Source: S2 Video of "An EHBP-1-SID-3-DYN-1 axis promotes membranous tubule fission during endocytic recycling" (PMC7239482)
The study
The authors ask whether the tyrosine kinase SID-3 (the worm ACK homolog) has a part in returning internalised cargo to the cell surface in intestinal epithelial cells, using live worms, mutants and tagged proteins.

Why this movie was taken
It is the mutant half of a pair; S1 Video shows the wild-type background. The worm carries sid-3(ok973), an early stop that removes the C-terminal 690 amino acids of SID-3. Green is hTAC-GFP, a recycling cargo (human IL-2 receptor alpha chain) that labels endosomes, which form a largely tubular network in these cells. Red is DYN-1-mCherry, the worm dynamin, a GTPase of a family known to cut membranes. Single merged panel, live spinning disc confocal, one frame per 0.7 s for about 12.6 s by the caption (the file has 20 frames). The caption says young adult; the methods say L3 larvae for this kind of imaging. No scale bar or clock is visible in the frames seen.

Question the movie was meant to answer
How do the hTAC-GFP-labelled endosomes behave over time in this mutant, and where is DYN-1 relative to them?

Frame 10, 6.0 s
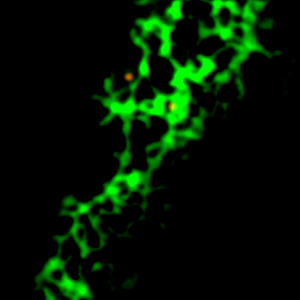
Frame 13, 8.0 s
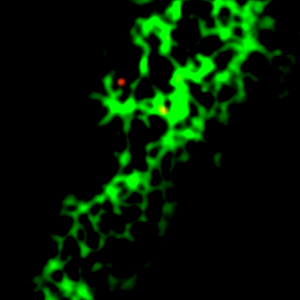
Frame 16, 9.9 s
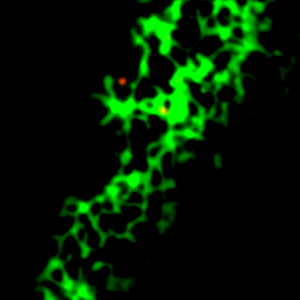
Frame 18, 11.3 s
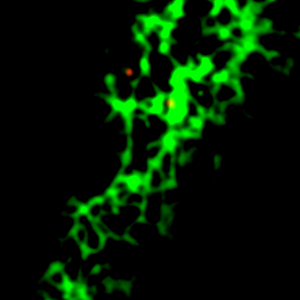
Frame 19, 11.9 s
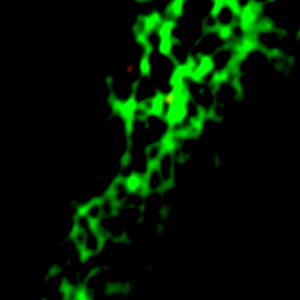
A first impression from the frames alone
Both DYN-1 puncta slide past the hTAC network twice by nearly the same step, and the second offset is held. Seen: between 5.3 and 6.0 s, and again between 10.6 and 11.3 s, both puncta step in nearly the same direction and by similar amounts, while nearby hTAC nodes move only a small fraction of that. The first step reverses by about 7.3-8.0 s. The second is still present at 11.9 and 12.6 s, when the loop punctum lies over the central swelling. A lag between sequentially recorded channels could explain a one-frame mismatch, but it does not readily explain an offset held for three frames with no catch-up by the network. The GFP-channel signal of the gap punctum also goes with it at 6.0 and 11.3 s. Inference: the puncta may sit on a layer or organelle that shears against the hTAC network when the gut or body moves, such as structures nearer the lumen or in adjacent tissue. If so, DYN-1 overlap with hTAC in one plane is projection, and neither punctum is a dynamin site on the recycling tubules.

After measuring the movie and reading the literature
Red spots shift together: probably delayed colour channels
The two red dynamin spots really do jump together across a nearly still green network, but the red field does the same in the normal-worm movie, and the best explanation is that the two colours were recorded at slightly different times and the pictures were then lined up so that green stays still.

The first reader saw two DYN-1 puncta slide past the hTAC network and proposed that they ride on a layer that shears against it. The motion is in the pixels: at both steps, both puncta move about 8 px while the green field moves less than half a pixel. The first offset fades over three frames; the second is held and grows to 14 px. The two puncta move as one throughout the movie.

What cannot be tested comes first. The raw channels, the order of exposure and the depth of the puncta are not available, and the mutant movie shows no direct trace of frame alignment. The cause in that movie is therefore inferred.

The inference rests on the wild-type movie. There, 17 of 23 red peaks jump together by about 2 px at frame 57 while green stands still. They include spots on hTAC tubules and on the basal edge. A blank strip of changing width at the top of the frame, in both channels, shows that frames were aligned after recording. The red offset follows the worm velocity that this alignment removed: r 0.56, or 0.74 without one outlier, with the right sign in 10 of 10 displaced frames. This is what a delay between exposures leaves after alignment on green. An offset held for three frames then needs only sustained movement, and frames 18-20 of the mutant are where green changes most, although that link disappears as a rank test (p 0.11) and rests on those frames.

The reader's strongest argument was that the green signal of the gap punctum goes with it. This is true, but in both movies green changes with red at a slope near 0.4, and in wild type it fades as red bleaches. Colour mixing is the simplest reading. Against it, the mutant ratio varies, and six of 23 wild-type red peaks barely move, most of them on very bright green. Real shear keeps about one chance in seven.

The paper reports that remaining DYN-1 puncta rarely overlap tubules; it does not mention the joint displacement, exposure order or alignment in the passages and figures read. Errors from non-simultaneous channels are known. For these two movies, the position of DYN-1 relative to a tubule in a given frame is uncertain by up to about 2 px in wild type and 14 px in the mutant. This does not test the paper's counts. Simultaneous two-camera recording or the raw channels would settle it.

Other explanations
1. Real shear between mCherry structures (other depth, gut granules, adjacent tissue) and the hTAC layer; about 0.14. For: the gap spot moves in the green image too (13 of 20 frames); non-constant G/R in S2; separation not perfectly constant. Against: in S1, 17 of 23 red peaks, including those on hTAC tubules and the basal edge, shift by about -1.6 to -2.5 px together, and the offset follows compensated velocity, not position. Not testable here: depth or identity of the puncta (no z-stack, no DAPI channel).
2. Red channel alone misregistered; about 0.06. For: near-rigid shift. Against: the red frame edge did not jump at S1 frame 57 (2.3 to 2.4 px) while red features moved -2.2; in S2 frames 9->10 the speck at (65,285) moved about +2 px in x and the puncta +6.5 to +7.1.
3. Directed transport of two independent carriers; under 0.01. Against: step correlation 0.98.
4. Noise, spliced or repeated frames; under 0.01. Against: bright puncta and no repeated frame.

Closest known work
PMC3984138 (opened, passages): nearest. Non-simultaneous imaging of moving vesicles shifts the two channels and defeats ordinary colocalisation. Same: the error class. Differs: cultured cells, no shared shift left by alignment on one channel. Nothing biological is left as new; what is left is only that these two movies carry the error.
PMC9518861 (opened, passages): worm movement and deformation cause artefacts in two-channel imaging. Same: organism and cause. Differs: intensity artefacts, simultaneous channels.
PMC8219167 (opened): only its citation of the source matched; no displacement seen in what was returned.
PMC4894640 (search result only): RAB-10/EHBP-1 tubules in the same tissue; not opened.
PMC12610399 (search result only): autofluorescent gut granules, relevant to rival 1; not opened.

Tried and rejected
Tracking error: rejected by step correlations of 0.98 (S2) and 0.94-0.97 (S1). Red offset proportional to blank-strip width or to its one-frame change, using the first edge measure and a single punctum: found nothing, r -0.21 and -0.10; the central velocity with the whole red field did find it. Red frame shifted as a whole: not supported by the red edge. Green companion as independent proof of shear: weakened by dG/dR slopes near 0.4 in both movies, not fully removed. Blank strip in S2: none found; top-edge shading follows y offset (Spearman -0.59) but bottom edge does not (-0.09). 'Two events only': rejected, joint motion is continuous.

